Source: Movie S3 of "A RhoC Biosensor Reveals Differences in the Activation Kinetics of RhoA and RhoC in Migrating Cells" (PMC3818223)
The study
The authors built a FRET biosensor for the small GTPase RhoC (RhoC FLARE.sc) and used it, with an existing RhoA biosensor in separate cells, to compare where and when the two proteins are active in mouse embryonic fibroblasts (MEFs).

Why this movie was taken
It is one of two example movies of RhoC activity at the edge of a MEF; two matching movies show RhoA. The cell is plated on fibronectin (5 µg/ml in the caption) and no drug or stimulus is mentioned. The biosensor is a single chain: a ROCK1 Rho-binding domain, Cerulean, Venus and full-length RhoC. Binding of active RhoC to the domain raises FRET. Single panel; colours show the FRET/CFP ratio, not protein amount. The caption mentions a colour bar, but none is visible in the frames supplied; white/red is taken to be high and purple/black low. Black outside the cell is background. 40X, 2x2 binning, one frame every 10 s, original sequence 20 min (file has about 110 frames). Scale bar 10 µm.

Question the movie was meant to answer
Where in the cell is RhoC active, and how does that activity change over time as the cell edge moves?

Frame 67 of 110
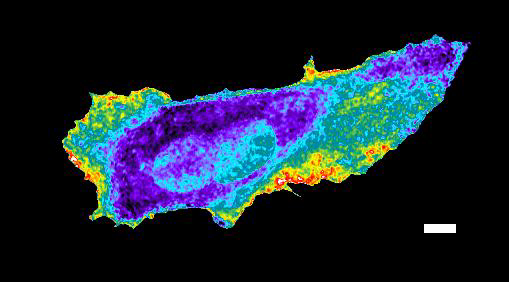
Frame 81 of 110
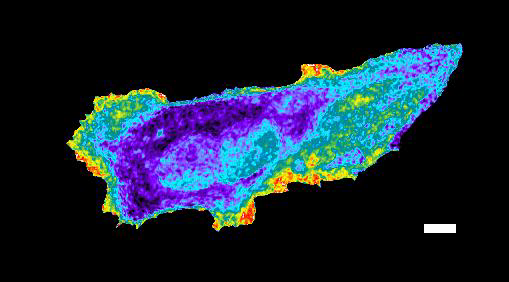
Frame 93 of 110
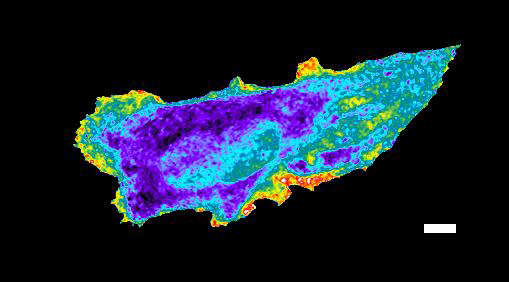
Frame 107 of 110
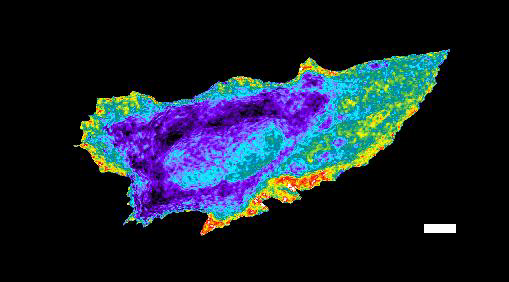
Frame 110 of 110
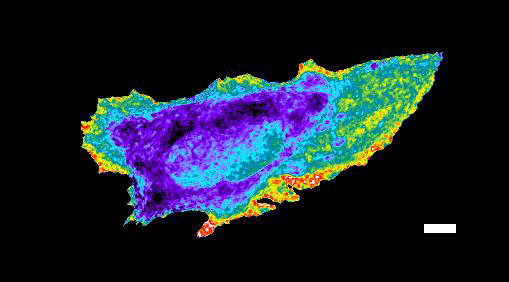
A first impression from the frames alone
Low-ratio patches open behind a persistently active rim, then fragment. Seen: one patch opens at about frames 77-79, becomes two patches several micrometres across by about 91-94, then breaks into smaller rounded spots, while the rim outside stays near peak. Established in this study's other material as noted: macropinosomes can read low inside. Inference: macropinosomes are a leading candidate, but a sharply bounded zone of RhoC inactivation or locally thick cytoplasm would look similar.

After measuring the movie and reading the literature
Dark patches behind active edge: possibly membrane folds
In one fibroblast, two rounded zones of low RhoC-sensor signal open behind a bright cell edge and shrink over about five minutes; they look like folding membrane that may be engulfing fluid, but nothing in this movie tests that.

Nothing in this movie can prove what the patches are: the cell has no DIC, donor image, tracer or dead-sensor partner. What follows is one event in one cell.

The patches are real in the ratio image. Behind the lower flank two zones fall to near the bottom of the colour range while most of the edge outside stays high. Nucleus, upper lamella and whole-cell mean do not fall, so bleaching or rescaling does not explain them. They peak at about 56 and 26 µm². Low areas as large occur in the first frames elsewhere in this lamella, but these are shallow and brief; the right patch persists in 17 of 18 frames.

The first reader's sequence needs correction. The zones arise separately on either side of an active bridge. They then mainly shrink: the right one condenses to about 10 µm², its centre moving about 7 µm inward, and the left shrinks in place, while a third spot has its own origin. The rim is interrupted by a low zone for seven frames.

The DIC movies offer two guides, and they disagree. In the single RhoA event (S5, Fig 2B) a ring of upfolded membrane reads low, contracts and closes into a vesicle. This resembles our sequence. In the single RhoC event shown (S6, Fig 2B) the cup reads high, and only the later lumen is partly low; ratio is not reduced at DIC structures in five of six frames. The paper says RhoC is high in the ring before closure, and our patches have no high ring. RhoC is what this movie reports, so the second guide weighs against the ruffle reading.

I still think ruffling, with or without fluid uptake, is the single likeliest cause, at about 50%. Thickened cytoplasm is about 20%, true RhoC inactivation without folding about 15%, dim lumen or background error about 13%. I had used pixel noise against thickening; a control failed, because the known raised ruffle in S5 is also noisier than other low-ratio cytoplasm. That argument is withdrawn. Cell retraction began well before the patches, so its timing adds little.

The paper does not describe the patches; its still of this cell resembles frame 1. The nearest known result is its own Fig 2B, and a review repeats it. Ratio artefacts at thin edges are documented. My limited search found no report of RhoC-low patches. What remains is an undescribed, probably ordinary event, worth a look only if the authors' donor channel shows normal intensity inside it.

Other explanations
(1) Flat zone of RhoC inactivation without folding: about 15%. For: deep low beside a high rim; no high ring; RhoC cups read high. Against: rounded, condensing spots. Untested (dead sensor).
(2) Locally thick cytoplasm, no uptake: about 20%. For: the perinuclear body, presumed thick, is the lowest-ratio region of this cell. My noise test against this is withdrawn: patch noise was higher than perinuclear (0.027±0.004 vs 0.020; local 95th percentile 0.0266), but in the positive control the raised DIC ruffle of S5 was also noisier than other low-ratio cytoplasm (0.062-0.072 vs 0.054-0.060, 6 of 6 frames). The S6 vacuole was noisier in 5 of 8. High noise therefore cannot tell thick from thin.
(3) Already closed vesicles with dim lumen, or background-subtraction error: about 13%. For: S6 lumen is partly low with a masked black core. Against: no S6-like high/low dipole inside the patches (halves 0.12-0.16), no masked holes seen.
(4) Bleaching, rescaling, splice: under 2%; disfavoured by steady or rising reference regions. A local focus change is not excluded.

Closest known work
NEAREST, opened: PMC3818223 itself. Same sensor and cell type; low RhoA ratio in a macropinocytic ruffle and a partly low lumen in the RhoC event (Fig 2B, S5, S6). Left as new: only an undescribed pair of low RhoC-ratio patches in one S3 cell, of unproven cause.
PMC4179697 (review, opened by keyword): RhoC active at circular ruffles before closure, RhoA burst after; no low-RhoC patches in passages read.
PMC8418531 (opened by keyword): noise and background subtraction create false ratio gradients at thin cell edges; edges, not interior patches.
PMC4857094 (opened by keyword): RhoA/B/C FRET sensors in endothelium; no such patches in passages read.
PMC4689489 (search abstract only): ruffles and macropinosomes in mouse fibroblasts; no RhoC sensor mentioned.
Pertz 2006 (Nature) not found in the open search; known only through citations.

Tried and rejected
First segmentation used a wrong region, replaced in a check. Noise as proxy for thin versus thick: its positive control did not separate known structures, so the argument is withdrawn. Dipole search: none found. Local-contrast search in other movies fires in 110/110 main, 93/121 S4 and 14/28 S1 frames, so it cannot count repeats; S4 and S1 absence is by eye. S7 has no usable second channel. My earlier statement that low area was 0-22 µm² before the event covered f29-78 only; f1-28 reaches 110 µm².

